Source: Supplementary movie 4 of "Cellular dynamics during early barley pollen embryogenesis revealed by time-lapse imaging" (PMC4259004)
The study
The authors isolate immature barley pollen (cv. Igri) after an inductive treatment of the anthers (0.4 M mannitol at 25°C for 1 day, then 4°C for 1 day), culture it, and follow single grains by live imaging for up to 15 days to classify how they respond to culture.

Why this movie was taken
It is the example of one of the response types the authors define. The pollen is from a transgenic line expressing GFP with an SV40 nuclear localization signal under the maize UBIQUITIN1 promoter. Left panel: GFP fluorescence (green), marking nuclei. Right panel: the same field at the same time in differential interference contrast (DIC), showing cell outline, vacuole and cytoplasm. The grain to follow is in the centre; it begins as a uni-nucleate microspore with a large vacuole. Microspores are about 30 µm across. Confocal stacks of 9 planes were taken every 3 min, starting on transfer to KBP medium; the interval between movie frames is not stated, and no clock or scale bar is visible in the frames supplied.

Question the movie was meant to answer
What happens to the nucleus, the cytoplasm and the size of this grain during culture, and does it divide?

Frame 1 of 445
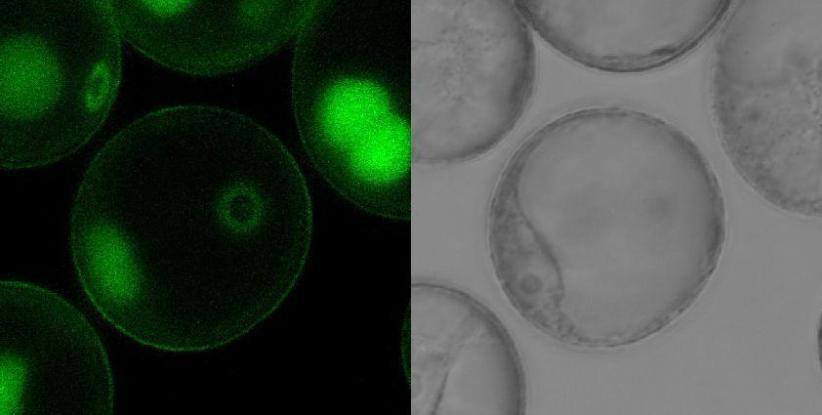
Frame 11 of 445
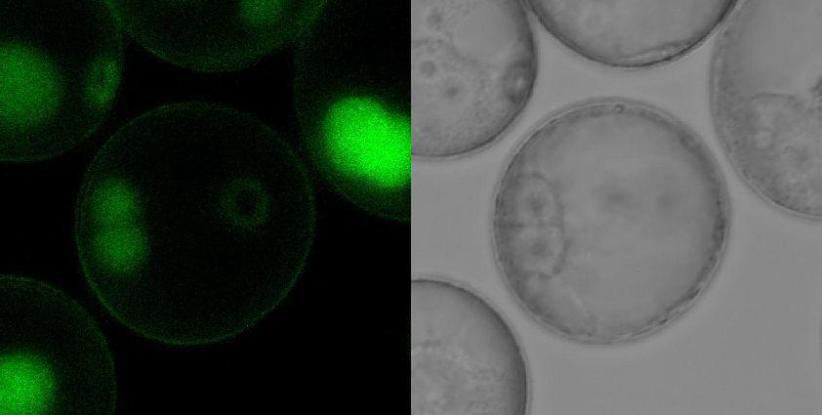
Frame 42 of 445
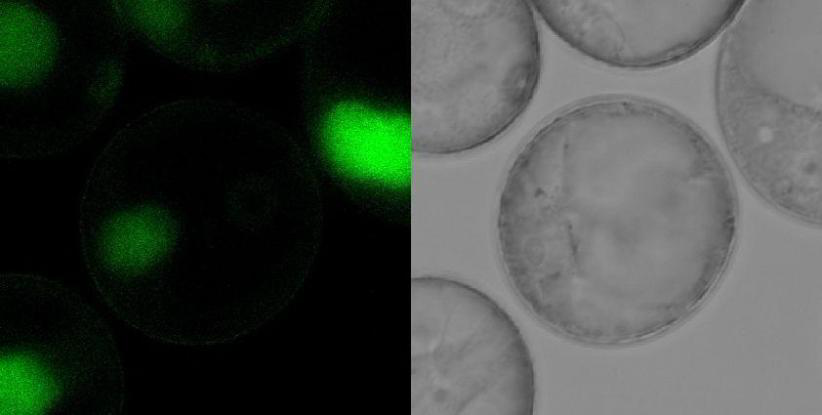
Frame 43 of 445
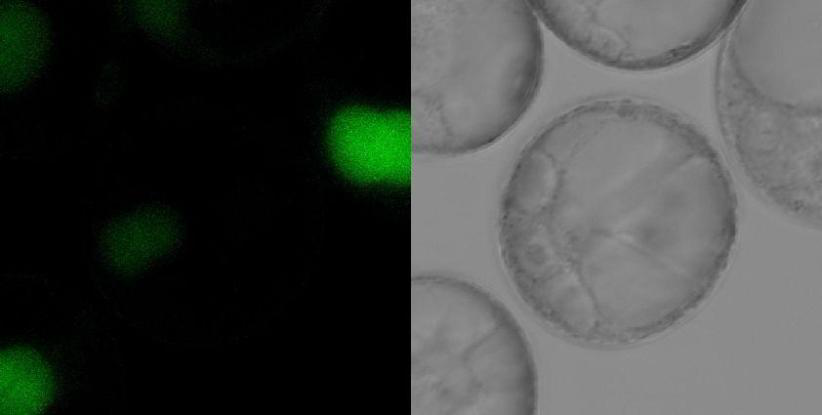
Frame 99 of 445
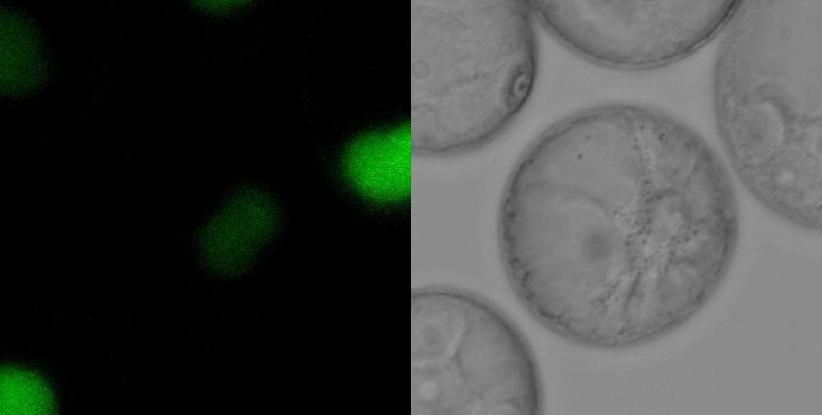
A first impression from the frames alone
Paired nuclei become one body before mitosis in three grains, which suggests recurrent nuclear fusion. Seen: in the central grain two lobes (frames 11-99) become one round nucleus (115), disperse once (127) and give two nuclei (140). The right-hand neighbour starts with two touching lobes (1-43), shows one round body by 178-203, then disperses (213-216). In the grain above, two bodies (287-330) become one (343-368), then uneven bodies (381 onward). Known: nuclear fusion is one route to spontaneous genome doubling in barley pollen culture. Inference: the notes treat these events separately, but the repeated order suggests fusion may be tied to mitotic entry, and that division after it can be clean (central) or disordered (neighbours). Overlap in projection, lobed nuclei and cropping at the field edge are real alternatives.

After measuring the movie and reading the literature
Barley pollen called "once-divided" probably divided twice
One pollen grain used to illustrate "divides once, then stops" already holds two nuclei when filming starts, and these come together into what looks like one nucleus before a division the paper does not count, so its final nuclei may be genome-doubled.

What could not be tested comes first: the z-planes, an envelope marker and DNA content are not available, so fusion and genome doubling are inferred. What is seen is that paired nuclei become one outline before GFP disperses, in 3 of 3 grains named; only the central grain is uncropped.

The central grain is called uni-nucleate, yet by frames 10-13 it has two GFP lobes and two nucleoli with a line between them. Sustained GFP dispersal occurs only at 127-133, so the pair was made before filming. The pair travels together for about 100 frames, sometimes looking round but returning to two lobes. At 105-126 it stays round, 1.12-1.17 times a lobe's width, with GFP up about 10%. Two nucleoli lie within one outline at 114-119, then vanish. One dispersal gives two nuclei and a wall, not four.

Several measurements count against certainty. Widening falls short of the 1.26 expected for merged spheres. Width also reached 56 px at 37-42, before lobes returned. An unfused pair in Video3 widens briefly. In Video8, the paper's fusion movie, the first merging matches the central grain, but the second compact phase (78-106) is no wider than a lobe and reverts to a long two-lobed body. I therefore put fusion before envelope breakdown at 0.72, and joining only on a common spindle at 0.17; both would double the genome.

The grain above shows mitosis, sisters touching, one body and renewed dispersal, but the top edge prevents a width test. The right neighbour is cut throughout.

The claim that fusion is tied to mitotic entry is not supported: lags run from about 22 to perhaps 88 frames, and a late merged body in Video8 was not seen to divide in the frames viewed. One clean and two cropped divisions cannot be compared.

The paper already reports fusion followed by mitosis (Figure 6). What remains new is narrow. Figure 3 uses this same grain, labels the early pair a symmetric division at 72-300 min, and shows the next image at 804 min. At 6 min per frame that is about frame 134, telophase of the mitosis measured here. The text says there was no further mitosis. So the one Type III grain filmed, of three scored, probably divided again after its nuclei joined. The other two are untested, and why nuclei join, or why this grain then stopped, is untested too. Original stacks would separate overlap from fusion; a DNA or centromere count would settle ploidy.

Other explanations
1. Two nuclei stay separate, overlapping in projection, and join only on a common spindle at envelope breakdown: 0.17. For: earlier reverting round phases; Video8's 78-106 phase reverts. Against: wider than a lobe, two nucleoli in one outline. It would still give genome-doubled daughters.
2. A single lobed nucleus from the start: 0.06. For: little dip in frames 1-3. Against: DIC line with paired nucleoli at 10-13; the authors label two nuclei at 72 min.
3. Other: 0.05. Two stacked spindles giving four nuclei seen as two (against: only two bodies are seen to frame 445), or the pair forming in frames 1-11 as Fig. 3B,C implies (against: no GFP dispersal there).
4. Cropping: real for the right and upper grains, cannot explain the central one.

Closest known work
PMC4259004 (opened; source): nearest. Same: sister nuclei fuse, then divide (Fig. 6, Movie 8). New: the Type III example grain is not described as fusing or as dividing after the pair stage. PMC8777211 (opened, passages): review noting spontaneous diploidization through nuclear fusion after the first nuclear division; no imaging of this. PMC7648746 (opened, passages): Brassica live imaging; no nuclear-fusion passage found. PMC11843592 (opening of abstract only): Brassica time-lapse; no fusion mentioned there. Older fusion reports (Sunderland 1974, Kasha 2005, Gonzalez-Melendi 2005, Segui-Simarro and Nuez 2008) known only as cited in the source. Seven searches found no re-reading of this movie.

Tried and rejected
Fusion as a trigger of mitosis: lags about 22 to 88 frames, and one late merged body not seen to divide. Width or long roundness alone as proof: Video3 widens briefly (GFP near saturation) and Video8's second compact phase reverts. Daughter size as ploidy: the starting lobes and the daughters both grow. GFP level across frames 43 and 437: intensity/display steps. Widening in the grain above: cut by the edge. Disordered division caused by fusion: two cropped grains, no denominator.

